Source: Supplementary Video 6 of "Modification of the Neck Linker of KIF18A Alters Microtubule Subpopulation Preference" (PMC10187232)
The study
The authors change one reported phosphorylation site (serine 357) in the neck-linker of KIF18A and compare wild-type and mutant motors in cultured human cells depleted of their own KIF18A.

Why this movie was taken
It is the wild-type condition, filmed live in mitosis without the microtubule dye siR-tubulin that was used in companion movies. About 24 h before filming, cells received siRNA against endogenous KIF18A and doxycycline to induce siRNA-resistant GFP-tagged wild-type KIF18A. The single grey channel is taken to be GFP-KIF18A (brighter means more motor); no other marker is mentioned. One panel, with no labels, clock or scale bar in the frames shown. The caption does not give the cell line; the matching Methods assay reports RPE1 cells. That assay took z-stacks every minute for 30 min, which fits 31 frames, but the interval is not stated for this file. Pixel size and z-projection are not stated for it either.

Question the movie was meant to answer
In a mitotic cell with wild-type GFP-KIF18A and no microtubule dye, how do the position and orientation of the labelled structure behave over time?

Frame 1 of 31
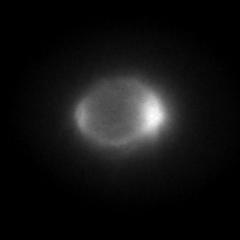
KIF18A is a plus-end-directed kinesin. In other work it walks along spindle microtubules, gathers near the plus ends of kinetochore fibres and damps their growth and shrinkage, which limits chromosome oscillation and helps align chromosomes at the metaphase plate. The neck-linker joins each motor head to the stalk and docks as the head steps, so a phosphate at serine 357 could alter stepping and hence where the motor accumulates. Here, RNAi has been used to remove the cell's own motor, and GFP-tagged wild-type KIF18A stands in for it. Without a microtubule dye, the motor alone must report how the structure moves and turns, without any effect the dye itself might have on microtubules.

At the start, the motor is concentrated in two opposed caps, one much brighter, on a barrel-shaped body with a dim interior and a faint rim. This is probably a bipolar spindle before full alignment: in the companion movie with siR-tubulin, the same motor forms such caps at the two microtubule poles before it builds the paired bands flanking a metaphase plate, and no bands are visible here yet. Poles and chromosomes are unlabelled in this cell, so the stage remains an inference. Around the body lies a wide, round, very faint glow, probably cytosolic motor filling the rounded cell. The unequal caps could reflect a real bias in motor loading, or a tilted axis with one end out of focus.

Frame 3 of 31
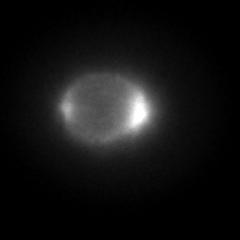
The spindle-like body moves as one unit toward its dimmer end, covering about a seventh of its length in steps of similar size. Its caps stay almost the same distance apart and their axis turns only about five degrees, so this is mostly translation with little rotation or elongation. The faint glow that probably marks the cytoplasm shifts with it, keeping a nearly constant margin on every side that can be seen. The whole cell or the stage is therefore probably moving, rather than the spindle being dragged through the cell by cortical dynein pulling on astral microtubules. The two cannot be told apart, because nothing fixed is in view.

GFP-KIF18A also becomes more concentrated in both caps: the weaker one narrows to a small point and the stronger one becomes a sharper, brighter wedge. The motor may be accumulating on microtubules gathering there, although a focus change could contribute. A changing tilt alone fits less well, since it would probably blur one end while sharpening the other.

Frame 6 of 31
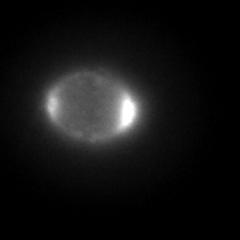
The spindle-like body keeps travelling toward its dimmer end, but now in uneven steps. It shifts, almost pauses while drifting slightly sideways, then shifts again, for a net move of about a seventh of its length. Its axis turns only about three degrees net. The surrounding glow makes the same uneven moves and the margin between spindle and glow barely changes, so the stop-start travel probably belongs to the whole cell or the stage and needs no pulling on the spindle.

In the last step the dimmer, leading cap advances farther than the brighter one, leaving the caps about 6% farther apart. If they mark poles, the leading pole may have been pulled outward, but a small change in tilt could do the same.

GFP-KIF18A at the dimmer cap fades slightly, then returns as a brighter, broader crescent, so its earlier narrowing to a point was not lasting focusing. The brighter cap stays compact. The interior carries more signal than the cytoplasm around it and ends at a smooth rim, as expected of motor bound along the outermost microtubules of a spindle.

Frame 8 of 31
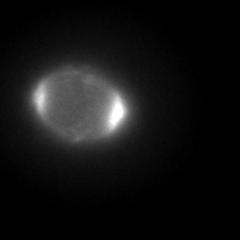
The spindle-like body first travels, then turns. It shifts about a tenth of its length toward its dimmer end with its orientation unchanged, then slows while the axis between its caps swings about six degrees, the clearest turn so far. The dimmer, leading cap makes most of that swing, moving sideways while the brighter cap moves little across the axis. Small KIF18A foci on the rim turn by only a degree or two in the same step, so the leading cap seems to have moved relative to the rest of the body rather than the whole body rotating rigidly.

Stage drift cannot produce such a turn, and rotation of the whole cell alone would carry the rim foci along. If the caps mark poles, cortical dynein may have pulled off-axis on the leading pole's astral microtubules; a small tilt that brings a different part of that cap into focus could also shift it.

Cap spacing stays nearly constant, so the earlier slight lengthening persists. GFP-KIF18A at the brighter cap forms a narrower, more angular wedge, perhaps as microtubules there gather or the focus changes. The dim interior persists, with no bands typical of aligned chromosomes.

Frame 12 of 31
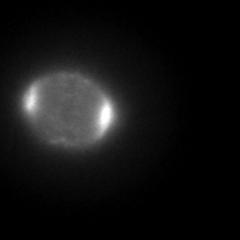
The axis of the spindle-like body now rocks rather than keeps turning. It holds nearly steady at first, swings about three degrees between the caps (about five in the outline), then returns part or most of the way, so the net turn is close to zero. If the caps mark poles, this could reflect cortical dynein pulling on astral microtubules from changing sides, with neither side winning for long, though so small a swing could also come from focus. Meanwhile the body travels about another ninth of its length toward its dimmer cap, still in uneven steps; the faint cytoplasmic glow moves with it, so this part is probably whole-cell or stage movement.

The small knob of KIF18A on the rim slides some fifteen degrees around the rim toward the dimmer cap, farther than the axis turns, then flattens into a row of weaker foci. Motor or microtubules along the rim are probably rearranging.

GFP-KIF18A at the dimmer cap brightens slightly and changes slant, while cap spacing shrinks only about 2%, within measuring error. No metaphase-like bands form.

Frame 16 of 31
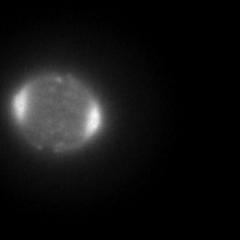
KIF18A begins to gather near the middle of the spindle while its signal evens out between the two ends. Small foci appear in the interior and at both flanks, mostly around the equator and hardly at all nearer the caps, and the equatorial interior brightens slightly. This is where motor would collect at kinetochore-fibre plus ends as chromosomes align; in the companion siR-tubulin movie the same motor gathers in this way before metaphase. No kinetochore marker confirms it, and two clean bands are not yet resolved.

The brighter cap loses some of its peak while the dimmer one nearly holds its brightness and spreads along the rim, so the two nearly match. Bleaching alone would dim both, so motor has probably redistributed, or the axis has tilted and brought the ends to a more similar focus. Either way, a fixed bias in motor loading now looks less likely.

The spindle moves about another eighth of its length, about half of it in the last step, and now partly sideways, together with the surrounding glow. Its axis wavers only one or two degrees and ends where it began, so any off-axis pulling on the poles stays balanced. Cap spacing drops about 2%, too little to show real shortening.

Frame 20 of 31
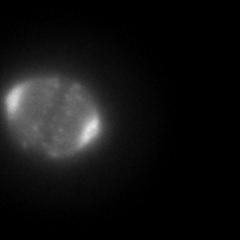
The spindle reaches an aligned, metaphase-like state and then very probably enters anaphase. KIF18A foci become clearest around the equator, paired at each flank on either side of the midplane, as expected of motor at kinetochore-fibre tips facing sister chromosomes. In the last step a dim cleft opens between them across the spindle, roughly perpendicular to the axis, and the paired foci move apart at both rims. The caps separate by roughly 10%, two-thirds of it in that last step, as expected if sister chromosomes part and the poles move outward. In the companion siR-tubulin movie, the bands of the same motor split in just this way as separation starts. Tilt bringing a motor-free plate into view is less likely but not excluded without a chromosome marker.

Before the cleft appears, the axis is already turning: about six degrees by then and ten by the end, all in one direction, the largest sustained turn so far, with little net travel. Unbalanced cortical dynein pulling is a plausible cause, though whole-cell rotation could contribute.

Both caps dim somewhat, through motor release, focus or bleaching, while the equatorial foci persist.

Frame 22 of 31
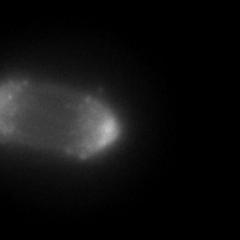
The spindle is very probably in anaphase: its two KIF18A-bearing halves move rapidly apart, as expected once cohesin is cut and sister chromosomes can separate. The narrow cleft becomes a broad interzone, with foci at its facing margins roughly three times farther apart, a little over half of that gain in the second step. Opposite movement of the halves rules out stage drift and makes tilt an unlikely explanation for the cleft.

The cap that stays in view advances outward while the cytoplasmic glow beyond it hardly moves, so the pole nears the cell edge and their margin shrinks by about a third. The distance from cap to facing foci shortens by roughly a quarter, so pole separation (anaphase B) probably contributes more than chromosome-to-pole movement. In human cells, early-anaphase elongation is driven mainly by EG5 and KIF4A sliding midzone microtubules, with cortical dynein judged unlikely to drive it (PMC8098747). The other cap leaves the field, so final pole spacing cannot be measured. The axis swings back about ten degrees, undoing most of the turn made just before.

GFP-KIF18A dims and spreads at the visible cap without collecting in the interzone, which suggests motor release or microtubule remodelling, though focus or bleaching may contribute. No cleavage furrow has formed.

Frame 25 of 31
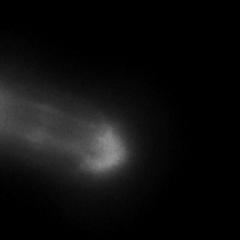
The spindle continues through anaphase and is probably building its midzone, the antiparallel microtubule array that forms between separating chromosomes. The gap between its two KIF18A-bearing halves widens by about a third in the first step, then the other half slips out of view while the visible cap retreats only slightly, so separation probably continues. The spindle then turns about ten degrees as the cap swings sideways. The surrounding glow swings with it, so whole-cell movement is likely to contribute, with uneven cortical pulling also possible.

GFP-KIF18A now marks faint lengthwise streaks and, by the end, a weak patch in the interzone. In other work this motor is found at the midzone from anaphase onset (PMC8098747), and in the companion siR-tubulin movie its streaks lie between the separating halves; here it is probably binding midzone bundles as they narrow and compact.

The cap loses its bright pole-like peak and shortens into a smaller, hollow-backed crescent. Motor release from the poles and shortening kinetochore fibres (anaphase A) could explain this, though focus may blur it. The glow stretches into a long shape and narrows modestly at the interzone, but no distinct furrow is visible yet.

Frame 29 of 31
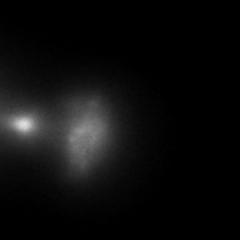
The cell passes from anaphase into cytokinesis, with its midzone compacting toward a midbody. In the first step the faint cytoplasmic glow pinches to a clear waist between the daughters, showing that the furrow has very probably begun to cut in, although the membrane itself is unlabelled. The contractile ring normally squeezes midzone microtubules into a tight bundle with overlapping plus ends at its centre. As a plus-end-directed motor, GFP-KIF18A would gather there: its weak interzone patch and streaks converge inside the waist into one compact focus that becomes the brightest signal, despite a brief dip. Bleaching cannot explain that gain.

The focus and visible daughter half then keep nearly constant spacing, so separation on this side has largely stopped. Their axis first swings farther the way it was turning, then back by about sixteen degrees, while both shift toward the hidden half, perhaps by daughter-cell repositioning or stage movement.

The crescent loses its hollow and becomes a diffuse, filled body broad across the axis. Spindle disassembly and motor on or in a reforming nucleus could explain this; in the companion movie the same motor marks the DNA at this stage. Defocus or released cytoplasmic motor also could contribute.

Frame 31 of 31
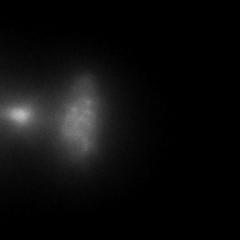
The cell is probably late in cytokinesis, with the midbody holding its plus-end-rich microtubule bundle while the daughter half settles behind it. GFP-KIF18A at the compact focus stays bright through the first step, then dims by perhaps a fifth and spreads slightly, though it remains the strongest signal. Motor may be leaving the bundle or being degraded; a focus shift is equally possible, because the daughter body sharpens as the focus dims.

That body first narrows into a band across the axis, then regains width, with a straighter outer edge and grainy texture. This fits a flattened, reforming nucleus containing motor, and makes pure defocus of the earlier filled shape less likely, but no nuclear marker confirms it.

The axis between focus and body turns about five degrees more, mostly in the first step, while their spacing shrinks slightly, so separation on this side has not resumed. Both then shift sideways together, through whole-cell or stage movement.

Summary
KIF18A walks toward microtubule plus ends. In other work it gathers at kinetochore-fibre tips and damps chromosome movement. Here GFP-KIF18A first sits mainly in two opposed caps, very probably the spindle poles. From frame 1 to 16 the spindle travels about 0.6 of its length toward its initially dimmer end, in uneven steps, and the faint cytoplasmic glow travels with it, while the caps become nearly equal. KIF18A foci gather around the equator (frames 12–19), as expected as chromosomes align. Between frames 16 and 20 the axis turns about ten degrees; in the last step a cleft opens. By frame 22 the halves are moving rapidly apart, very probably in anaphase. KIF18A then fades from the caps and marks interzone streaks (frames 23–25). A furrow-like waist appears by frame 26, and the streaks converge into a bright, midbody-like focus by frame 27. By frame 31 a grainy, flattened body lies beside it, probably a reforming nucleus. At one frame per minute, which is unconfirmed, anaphase would begin about 19 minutes in and the compact focus would form by about 26. Poles, chromosomes and membrane are unlabelled.

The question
Largely answered for this cell. The spindle moves across the field before anaphase, but mostly together with the cell: the glow around it shifts by a similar amount and in the same steps, and the visible margin between spindle and glow stays nearly constant (frames 3–20). The spindle therefore roughly keeps its place in the cell; whether the cell or the stage moved is unknown, and the leading side of the cell leaves the field. Cap spacing stays steady within about 10%. The axis turns about fourteen degrees net over frames 1–16, including a small rock at frames 8–12, then about ten more by frame 20. It swings back about ten at frames 20–22, out again by frame 26, and back by frame 29. In the companion movie of the S357D mutant without dye, the axis of the motor-bearing mass turns through roughly ninety degrees in 31 frames and no anaphase is seen. The wild-type spindle is thus much steadier in orientation and goes on to divide. In the dye-treated wild-type companion the spindle also stays put, so the dye is not needed for this steadiness. These are single cells.

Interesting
First, wild-type KIF18A sits strongly at the poles here, with only weak foci at the equator before anaphase. In the dye-treated wild-type cell the pole caps appear first and then fade as bright paired bands form. The stronger caps here could reflect expression level, stage or slower walking outward. I am fairly sure of the pattern, unsure of its cause. In other work KIF18A also stays near poles when its motor is inhibited (PMC10896213) or when inhibitory Cdk1 phosphorylation is reduced (PMC11602486). Pole, kinetochore and chromosome markers across expression levels would test it.

Second, the largest sustained turn before separation comes just ahead of the cleft and is mostly undone by frame 22. Cortical pulling may become unbalanced near anaphase onset, but one cell could do this by chance. Membrane and pole markers in many cells, with partial dynein inhibition, would separate spindle turning from cell turning.

Third, KIF18A moves from caps to a compact focus, suggesting that it reaches midzone plus ends and perhaps regulates them. The companion movie shows the same focus on the siR-tubulin bundle between daughters, so I am fairly confident that this is the forming midbody. PRC1 co-imaging, photoactivated motor and KIF18A loss after anaphase onset would test its role.

